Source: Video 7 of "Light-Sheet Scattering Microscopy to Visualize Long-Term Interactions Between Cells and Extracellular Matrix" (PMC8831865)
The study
The authors test light-sheet scattering microscopy (LSSM), which forms images from elastically scattered laser light without any label, as a way to film collagen matrices and the cells embedded in them, alone or combined with fluorescence.

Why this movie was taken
It tries the method on fast-moving immune cells. Primary human CD4+ T cells from healthy donors, stimulated with CD3/CD28 beads, were loaded with the dye CFSE (green, fluorescence) and embedded in unlabelled type I collagen at 2 mg/ml (rat tail according to the movie legend, bovine according to the matching figure legend). Gray is the LSSM scattering signal, which comes from collagen fibres; cells can also scatter light. Single panel: a 3D view of 3 slices from a 70-slice stack (1.5 µm steps), 20× objective, 37 °C. One frame per minute for about 1 h; the printed clock is min:s. The scale bar is not stated for the movie; the matching figure uses 20 µm.

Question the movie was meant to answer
How does a T cell move through the collagen over an hour, and how do its path and shape relate to the structure of the surrounding matrix?

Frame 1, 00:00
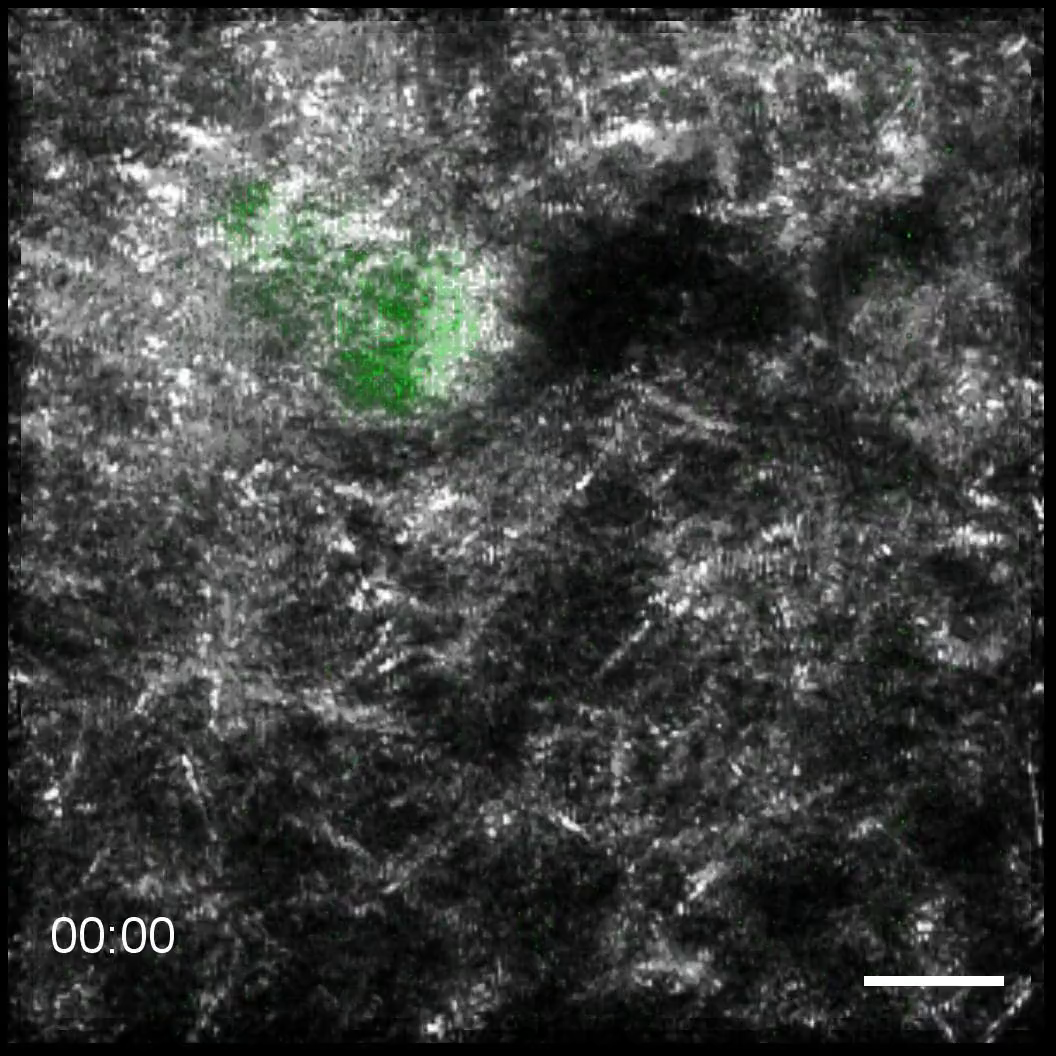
A CD4+ T cell, activated through CD3 and CD28 and filled with CFSE, sits in a mesh of type I collagen whose fibres and bundles scatter the light. Intracellular esterases activate CFSE, which then binds proteins covalently, so it marks the cell body but not any particular motility machinery. In other 3D collagen work, T cells move in an amoeboid way: actin-driven protrusion at the front and myosin II contraction at the rear squeeze the cell through existing pores, with little need for integrin adhesion or matrix digestion. The nucleus limits which gaps they can pass [PMC8416057], and leukocytes usually choose larger pores over smaller ones [PMC12307229]. The experiment asks whether this cell's path and shape follow the layout of the matrix.

At the start the cell is already asymmetric, with a broad, rounded body and a fainter, narrower extension reaching away from it, which suggests polarization. One frame cannot tell whether that extension is a leading protrusion or a trailing uropod, or even a second cell partly in these slices. The body lies in dense scattering, some probably its own, and borders a fibre-poor space wider than itself. That space could be a large pore offering an easy route, or a previously opened channel, although a shadow in the light sheet could also darken it. Elsewhere, short fibres run in mixed directions, with no single dominant track.

A 20 µm bar would make this cell more than twice the size of the CD4+ T cells in this study's long-term film, so the bar is probably 10 µm, and distances below assume that.

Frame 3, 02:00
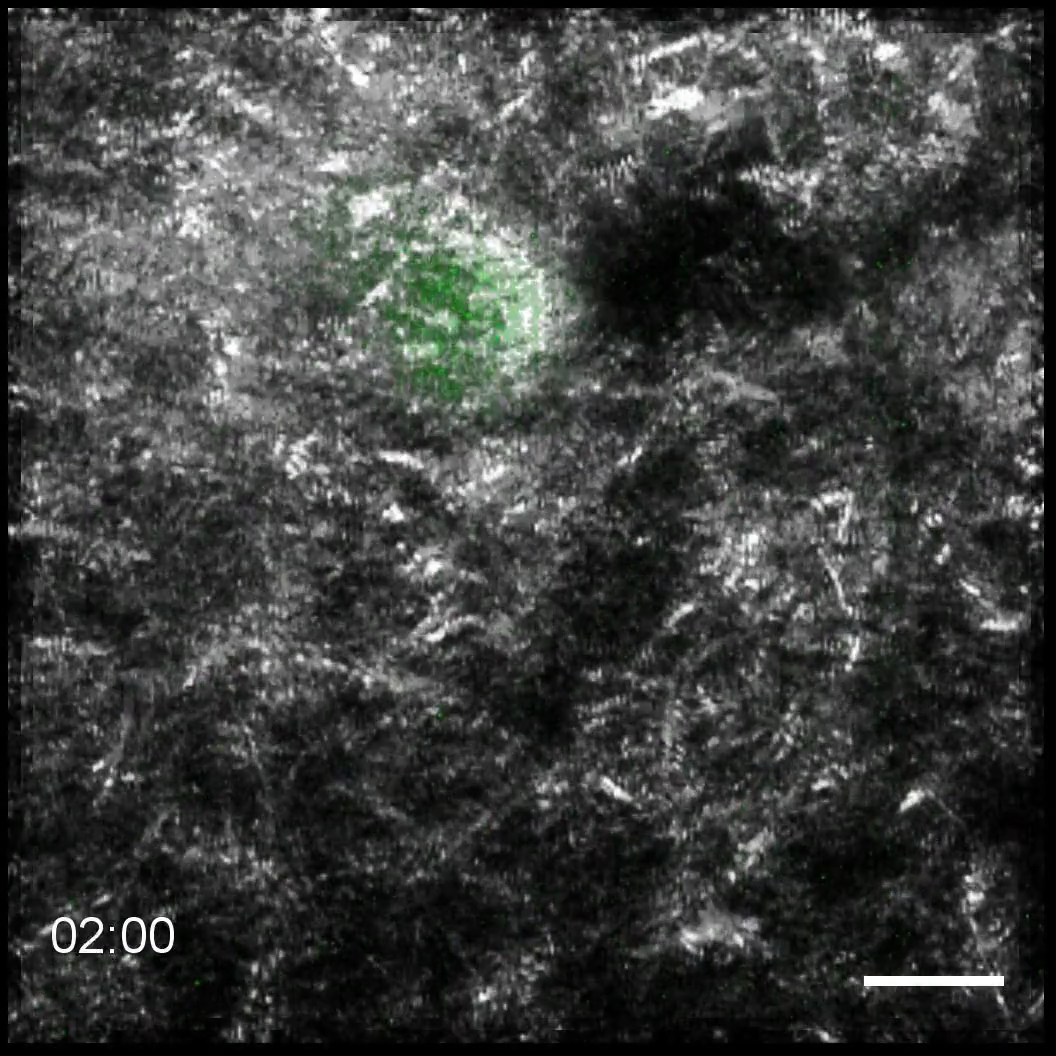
The T cell is pulling in its narrow extension while its body hardly travels through the collagen. The surrounding fibres and the fibre-poor space shift together in nearly the same direction as the cell, so most of the body's apparent advance is drift of the gel or stage. Measured against neighbouring fibres, the body's edge toward the space gains less than 1 µm (10 µm bar), whereas the far tip of the extension draws in by about 5 µm. Its distal CFSE patch fades by the first minute, leaving a short, broad stub by the second.

This favours a trailing process, probably a uropod drawn in by myosin II contraction, over a leading protrusion, although an abandoned protrusion would retract the same way. Some fibres fade while others appear, and total CFSE in these slices falls by about a third, so part of the tip, or of a second cell, may instead have shifted out in depth. The body stays rounded beside the fibre-poor space without entering it, so that space is not yet shown to be a route.

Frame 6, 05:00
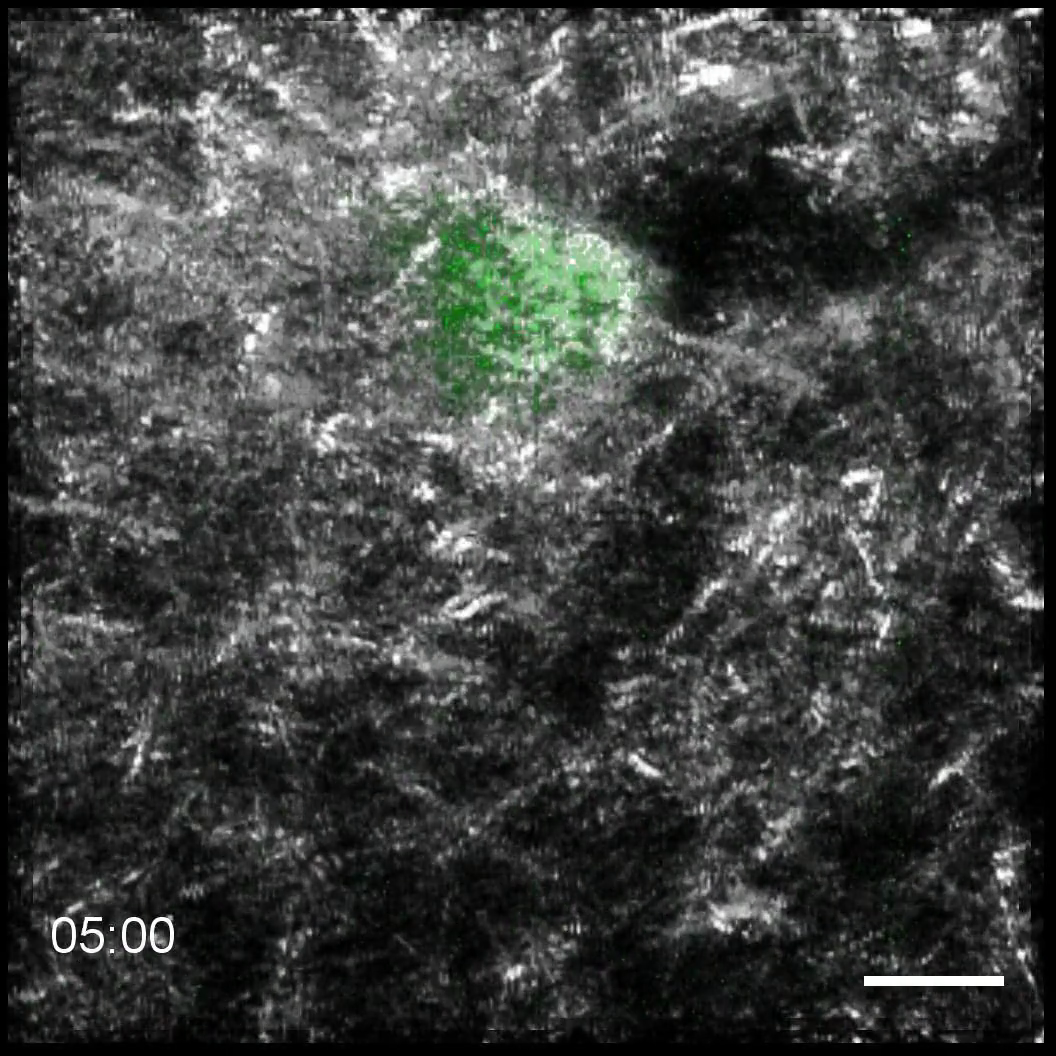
The T cell is now moving through the matrix, with its front pushing into the near side of the fibre-poor space after its rear stub has been pulled in. The fibres keep drifting together, but after subtracting that drift the leading edge still gains about 5 µm (10 µm bar), at a steady pace of roughly 1.5 µm per minute. The rear moves first: the stub shortens by about 3 µm in the first minute, then the rear stays put while the front continues, so the cell lengthens into a blunt wedge. Protrusion then outruns rear retraction, probably through actin-driven extension or pressure from cortical contraction; CFSE cannot tell these apart.

The front lies opposite the shrinking extension, which strengthens the reading of that extension as a trailing process. The space narrows from the cell's side, as expected if the cell is filling an existing pore, though a shifting shadow could mimic this. CFSE in these slices also recovers, so some of the growth may be cell volume returning in depth. A strongly scattering rim travels with the front, so it is probably the cell's own surface or cytoplasm, although compressed collagen remains possible.

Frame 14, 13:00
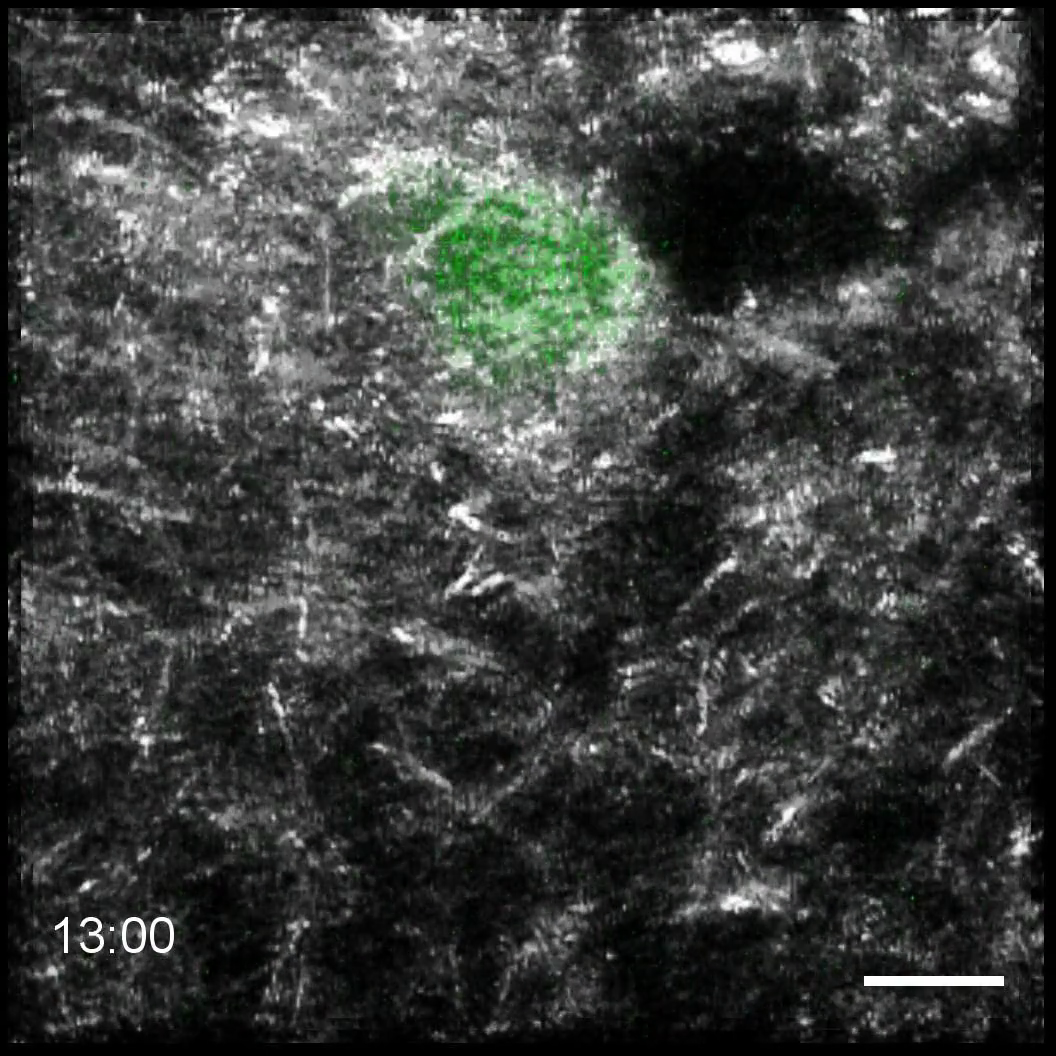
The T cell has stalled at the edge of the fibre-poor space and is changing shape without making lasting progress. Once the shared drift of the fibres is subtracted, its front ends about where it was at 05:00, and the space remains open ahead.

The extension opposite the front grows again, mostly in a single minute: by 10:00 a thin, CFSE-positive process reaches about 6 µm farther (10 µm bar) along strongly scattering material, and a minute later most of it has gone. At 11:00 and 12:00 a broader tail remains and the front sharpens, gaining only about 1 µm. By 13:00 the front has slipped back and the body is rounded, with a short rear stub.

Actin-driven protrusion and myosin II contraction are probably alternating without enough traction for travel; a tight pore holding back the nucleus is possible but unseen. This regrowth weakens my earlier reading of a uropod simply being withdrawn: the process could be a stretched tail or a competing protrusion. A scattering rim now outlines much of the rounded body, favouring cell surface over collagen compressed at the front.

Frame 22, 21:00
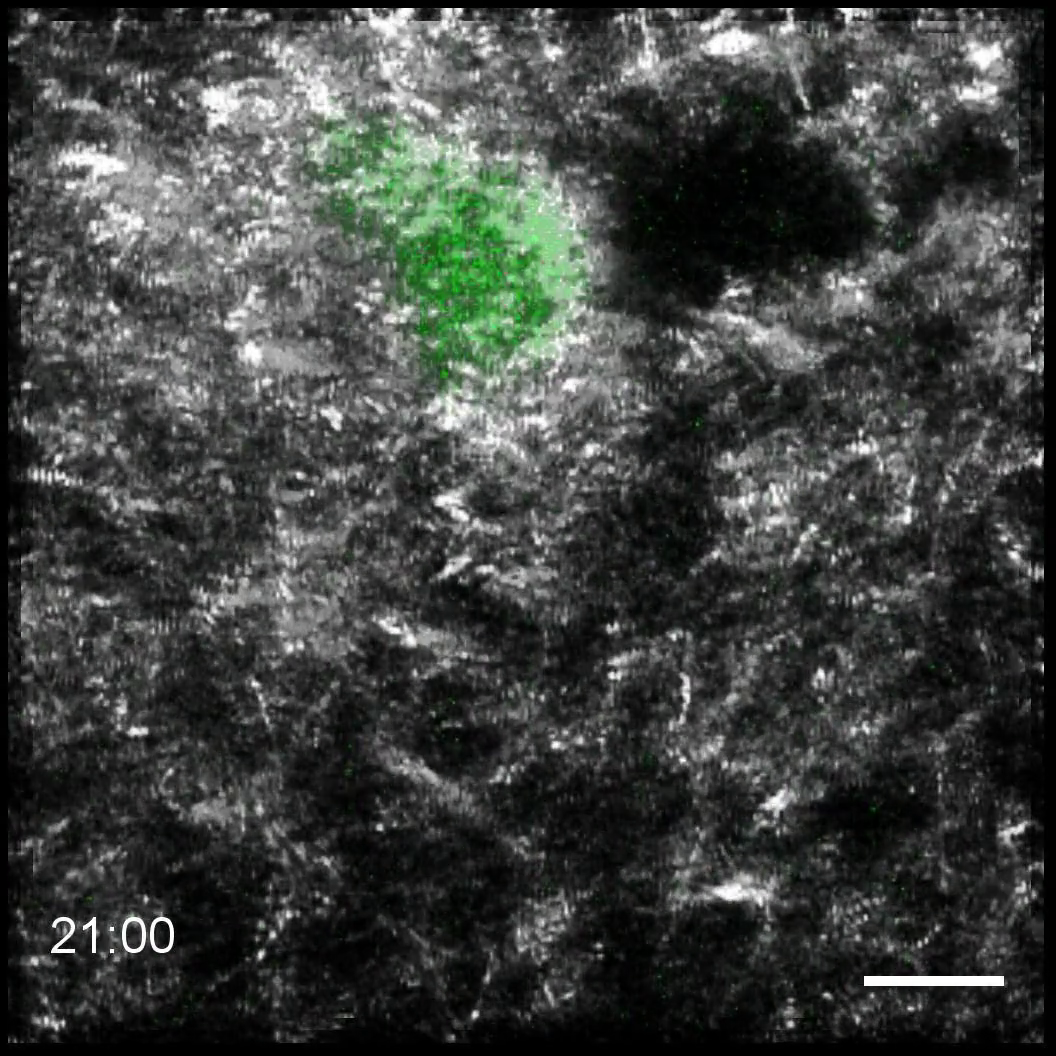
The T cell probes the fibre-poor space, then abandons the attempt and pushes out on the opposite side. After the rear process is drawn in by 16:00, a broad CFSE-filled lobe bulges into the space, and by 18:00 its edge has gained about 5 µm (10 µm bar). The lobe and a strongly scattering strip at its tip show that light reaches the near part of the space, weakening the shadow explanation. The base of the strip carries CFSE, so it is probably a thin protrusion, while its far end carries almost none and could be thin cell edge or a tugged collagen fibre.

A notch separates the lobe from the body, perhaps because the nucleus stayed behind, though it is unlabelled. By 20:00 the lobe has withdrawn, probably by myosin II contraction; a minute later the front lies about 3 µm behind its 13:00 position, while a thick process has grown by about 6 µm at the rear. Because this process grows as the front retreats, a competing protrusion now fits better than a stretched tail. An open pore alone evidently does not commit the cell to a path.

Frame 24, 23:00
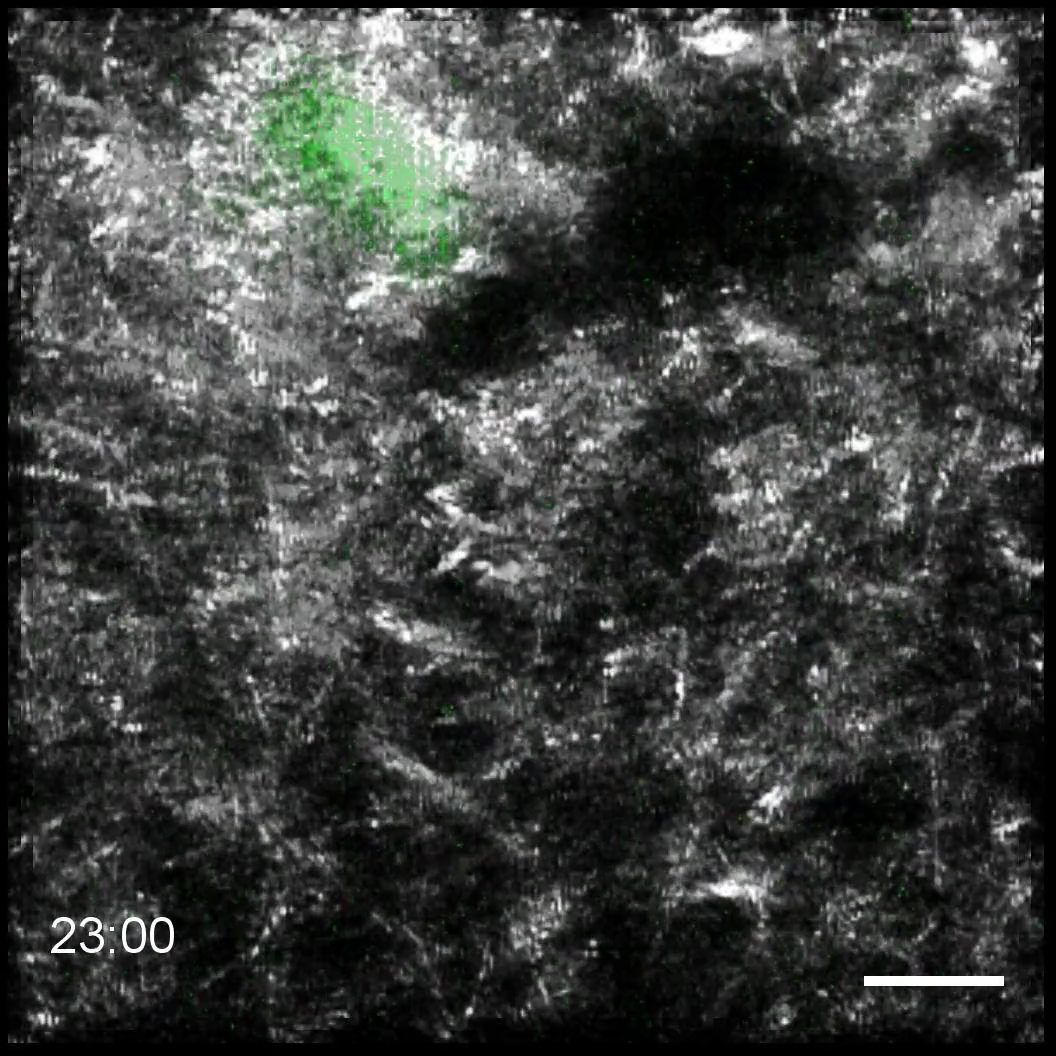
The T cell has reversed and is crawling away from the fibre-poor space, led by the process that grew on its far side. After subtracting the small fibre drift, that end advances roughly 5 µm while the former front and body withdraw about 8 to 9 µm (10 µm bar). Most of the broad body is gone by 22:00, leaving a slimmer, elongated cell. This is what a protrusion winning over its rival would produce, with myosin II probably squeezing the rear forward. CFSE in these slices falls by about a third, so some of the apparent thinning is probably cell volume leaving them.

Behind it, part of the cell's former position becomes a dark gap that joins the fibre-poor space, while nearby fibres largely stay put. The cell probably occupied a hollow in the collagen that does not close at once, and the original space could be an earlier stretch of such a track, though shadowing is not excluded. I earlier called this process a withdrawing uropod; here its counterpart acts as the leading edge.

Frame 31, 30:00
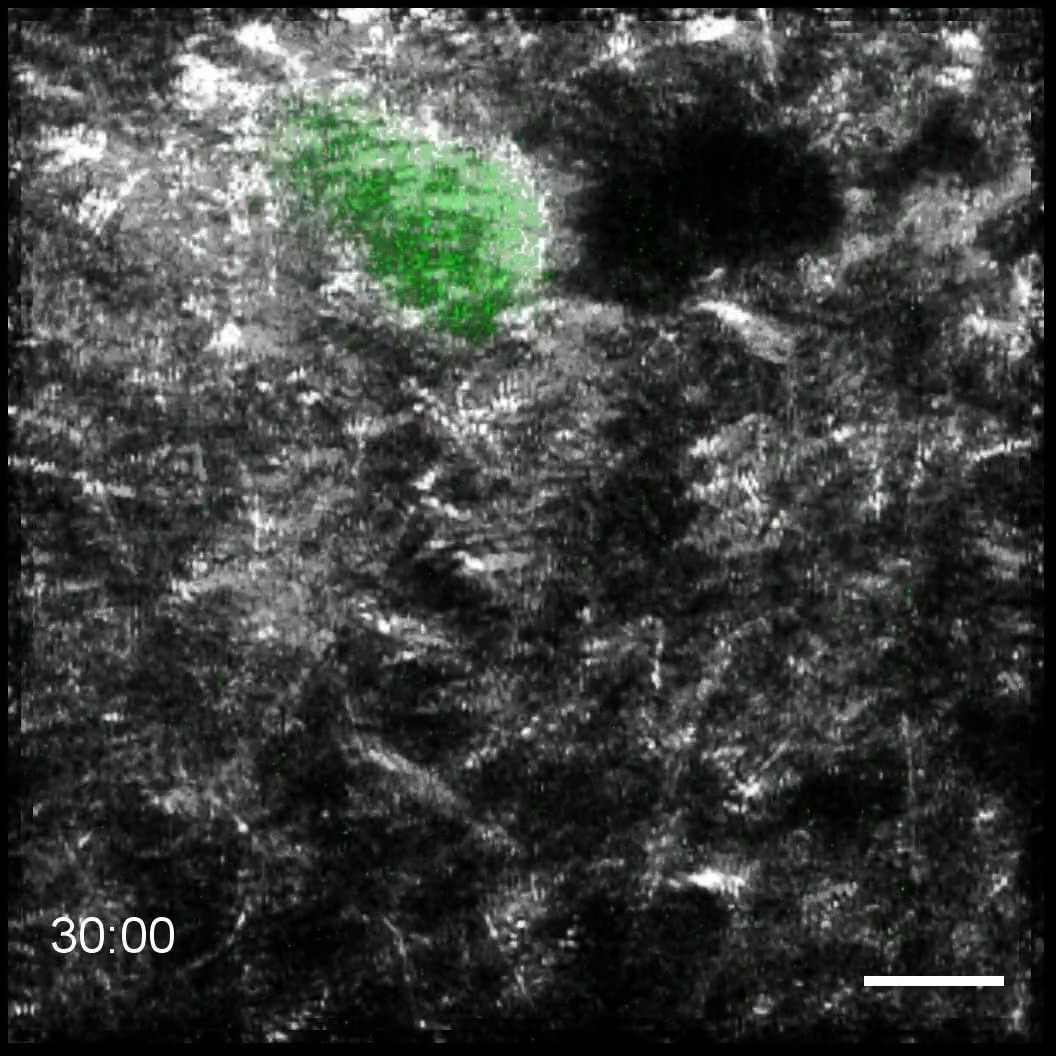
The T cell does not keep to its reversal: it pauses, then swings back and refills the hollow it had just left. Until about 28:00 its body stays compact, with no clear advance in either direction. A faint CFSE-positive side process in strongly scattering material varies in brightness but persists until 29:00, probably a weak competing protrusion. From 28:00 the end facing the space pushes out again, gaining roughly 7 µm relative to the fibres by 30:00 (10 µm bar), while the opposite end follows by only about 2 µm; the side process is gone by then. My 23:00 reading of one protrusion winning was therefore premature.

Reusing space that it already fits probably costs the cell less than opening new collagen, with actin and myosin II switching dominance between its ends. Its body also broadens as CFSE in these slices roughly doubles, so volume is probably returning in depth. The dark arm it re-enters brightens even beyond the CFSE signal at 30:00, so scattered light or a depth shift explains some of that brightening.

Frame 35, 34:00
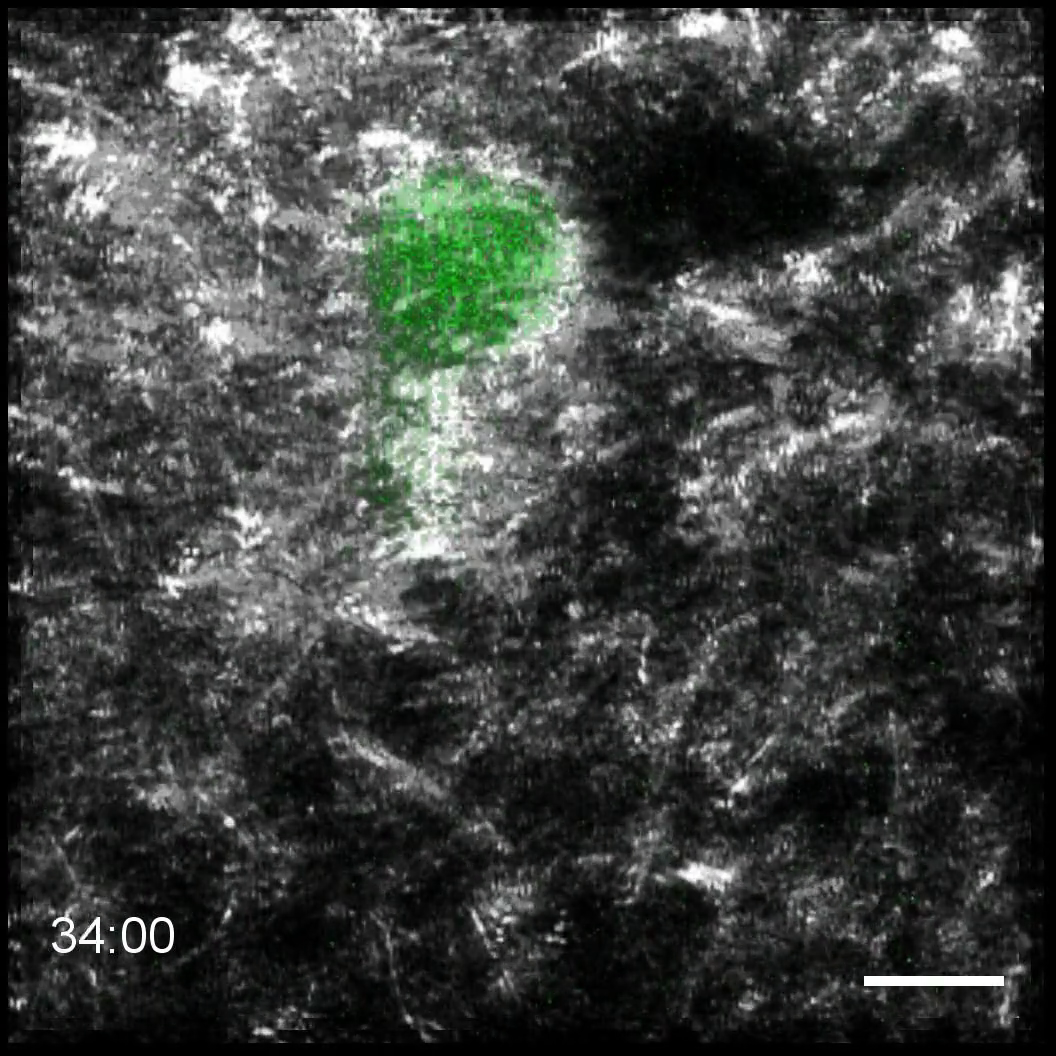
The T cell ends its advance toward the fibre-poor space and opens a new route sideways, into collagen it has not occupied during the movie. Up to 32:00 its old rear shortens while the front edges forward, and by 33:00 the main body is nearly round, as myosin II contraction of the old tail would produce. By then a narrow CFSE-positive process has already emerged from its flank; it lengthens by roughly 6 µm in the last minute, reaching about 11 µm (10 µm bar), while the front slips back about 1 µm.

Because it grows into ground where the body has not been, it is a protrusion rather than a stretched tail. It is probably actin-driven, testing a gap too narrow for the nucleus, since the bulk of the cell stays behind. Strong scattering appears under the body by 32:00, then borders and caps the process; this could be cell edge or displaced collagen. The cell again bypasses the open space, so pore size alone does not set its direction.

